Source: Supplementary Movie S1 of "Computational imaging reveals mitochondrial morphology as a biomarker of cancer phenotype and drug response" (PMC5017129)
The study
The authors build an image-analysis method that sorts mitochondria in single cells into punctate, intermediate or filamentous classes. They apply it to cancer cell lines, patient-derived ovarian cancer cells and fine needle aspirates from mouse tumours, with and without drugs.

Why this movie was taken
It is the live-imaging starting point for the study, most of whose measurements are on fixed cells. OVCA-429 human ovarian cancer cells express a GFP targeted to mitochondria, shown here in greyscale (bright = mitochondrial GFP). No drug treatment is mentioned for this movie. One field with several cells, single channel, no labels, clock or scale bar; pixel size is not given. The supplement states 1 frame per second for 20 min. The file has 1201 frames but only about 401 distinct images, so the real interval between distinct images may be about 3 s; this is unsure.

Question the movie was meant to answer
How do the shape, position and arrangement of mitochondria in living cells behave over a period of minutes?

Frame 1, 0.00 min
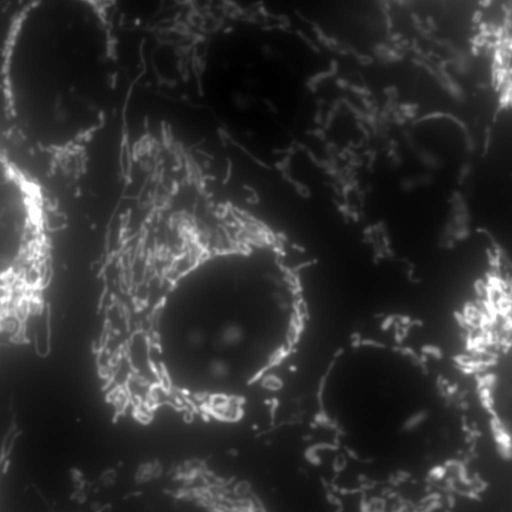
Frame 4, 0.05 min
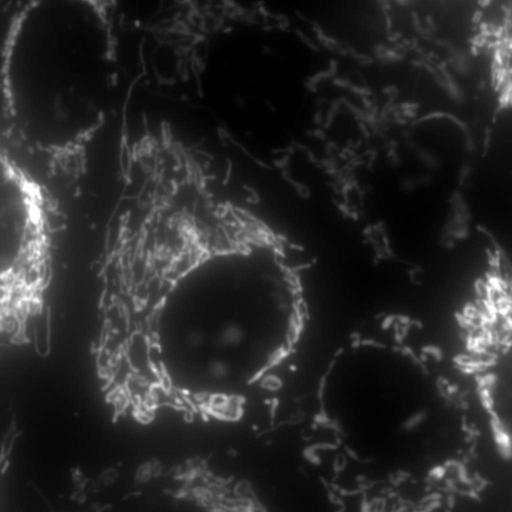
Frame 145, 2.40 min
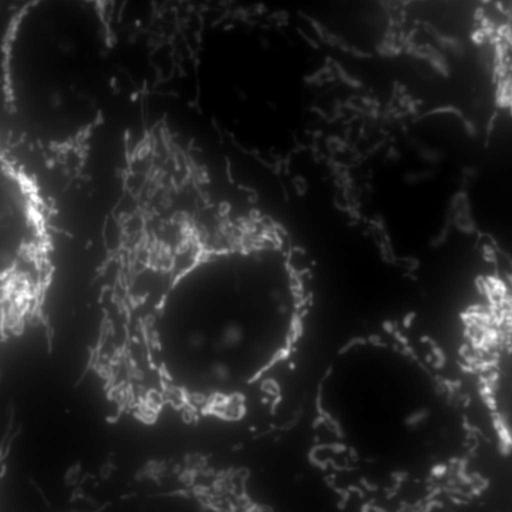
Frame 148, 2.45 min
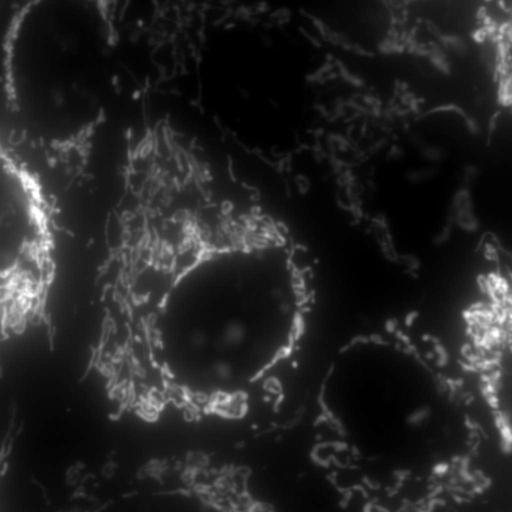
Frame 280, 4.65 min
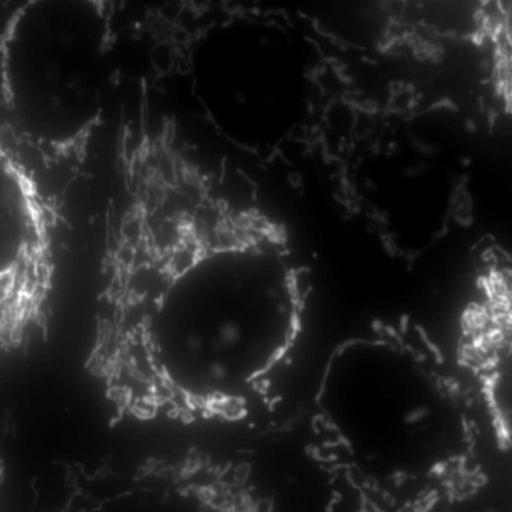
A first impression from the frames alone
Successive thin mitochondrial strands enter the same narrow territory, where a small punctum persists early on. Seen: strands reach past this corner at the start and again around 5, 7.5-9, 10-14 and 16-17.8 min, each withdrawing or breaking. They run in nearly the same corridor, and a small bright dot sits near its far end in many frames up to about 9 min. The far end lies close to or over mitochondria of other cells. Known: kinesin can draw out thin tubules, and cancer cells can form tunnelling nanotubes. Inference: a lasting microtubule track, a narrow cell process or an intercellular bridge could guide repeated attempts. Cell borders are invisible, so entry into another cell is not shown.

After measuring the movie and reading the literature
Thin mitochondrial threads reach out, then withdraw
In one cancer cell, five thin mitochondrial threads leave the same corner along about three lanes and withdraw or break, and one of the five meets a long-lived round bright dot, which then stretches out and later disappears from its place.

What this movie cannot test comes first: there is no membrane or microtubule label, no second colour and no second movie, so cell ownership, the pulling mechanism and fusion stay open.

The central cell ends in a wedge-shaped corner, and over 20 min its mitochondria send thin strands out of it. I count five episodes at this one corner; tips move at roughly 0.6-0.9 px/s. Some strands branch or loop, and some break: the first at 1.65 min, the fourth at 14.5 min.

The claim of nearly one corridor does not hold. After drift correction the five strands occupy about three lanes spread over 35 px, two of them used side by side. The first and fourth coincide, but five random positions would give such a pair 45% of the time, so this is no evidence for a lasting track.

The bright dot is real but was misplaced and cut short. It stays compact until 13.45 min, beyond the tips of the first three strands. Only one strand of five, the fourth, reaches it. After at least a minute of contact the dot loses about 30% of its peak within 3 s and becomes elongated. It falls most among 17 compact isolated spots on the same frames, and fifth most among 403 bright maxima of any shape; in its own earlier history one 3 s drop, of 23%, came close. The strand then breaks; the elongated remnant meets a new strand at about 16.1 min, its swelling fades and the strand withdraws, leaving the place empty. A bulb formed from the first strand's severed arm also opened from ball to tubule.

Not all evidence favours capture. The adjoining part of the strand did not brighten as the dot dimmed, and the farther part had begun to brighten earlier. The dot was already drifting towards the central cell before contact. The late swelling lies against an upper-cell tubule. I therefore put capture and partial recovery of an outlying mitochondrion at about 45%, within a broader and safer reading, ordinary dynamic tubulation, at about 80%.

That behaviour is established: extension, retraction, breakage and fusion of pulled tubules, and content passage through a tubule reaching a distant mitochondrion in muscle. An intercellular bridge is not excluded; this cell line can make nanotube-like structures, but longer ones and off the substrate.

The paper uses the movie only to say that mitochondria are dynamic, and the figures opened show stills or distributions. This is one more example of a known behaviour. Two-colour neighbours, a membrane marker and photoactivation of such a dot would settle the rest.

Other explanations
1. One lasting track or narrow bridge guides all attempts (about 8%). For: S1 and S4 coincide after drift correction, but such a coincidence has a 45% chance. Against: three lanes over about 35 px; S2 and S3 coexist side by side.
2. Tunnelling nanotube or other intercellular bridge (about 4%). For: far end overlies other cells' mitochondria; OVCA429 can form nanotube-like structures (PMC7828401). Against: those counted were over 30 um and off the substrate; here strands swing, branch and loop in the focal plane; no visible brightening of the dim upper-cell network where S3 overlies it (not quantified). Untested without a membrane label.
3. The dot belongs to the upper cell, or simply changed shape and left by itself while S4 passed over it (about 35-40%; compatible with ordinary tubulation). For: projection overlap, one event, no demonstrated transfer, an upper-cell tubule beside the later swelling, drift of the dot before contact. Against: 13 min of stability ending only after S4 arrived; site empties as the strand withdraws.
4. Focus or bleaching artefact (under 5%). Against: 16 other compact spots 0.88-1.52 and 403 maxima median 0.99 across the step. A local tilt out of focus is not fully excluded.
5. Phototoxic rounding: opposite direction (ball to tubule); not tested further.

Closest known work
NEAREST: PMC7478960 (opened): KIF5B-driven mitochondrial dynamic tubulation; thin tubules extend and retract along microtubules and can fuse. Same behaviour; other cells and labels. Left as new: only the setting (1 OVCA-429 cell, repeated at one corner) and one dot encounter.
PMC10998583 (opened): pulled tubules break, are retrieved, or fuse. Same outcomes; optogenetic force, COS-7 and other lines.
PMC3962456 (opened): in muscle a nanotubule reaches another mitochondrion and content passes (photoactivation). Closest to the dot encounter; content passage is not shown here.
PMC10215794 (opened, review): extension, retraction, fusion or kissing; cites Wang et al. 2015, which my search did not return.
PMC7828401 (opened): nanotube-like structures in OVCA429, fixed, >30 um, some with mitochondria; same line, different structure.
PMC5362504 (opened): nanotube transfer of mitochondria with two-colour labelling, absent here.
PMC12211560 (abstract only): model of sphere-to-tubule change.

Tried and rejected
1. Single shared corridor: rejected after drift correction.
2. Lane reuse by S1 and S4 as evidence of a lasting track: withdrawn; 45% expected by chance.
3. Dot on the path of all strands: rejected; 1 of 5 reaches it.
4. Dot change as a global focus or bleaching step: rejected with 17 compact spots and 403 maxima.
5. Transfer of dot content into the strand: tested, not shown.
6. Dot tracker after about 16.8 min follows the strand tip, so it is not used as proof that the dot travelled.
7. Speeds in micrometres: not given, pixel size unknown.

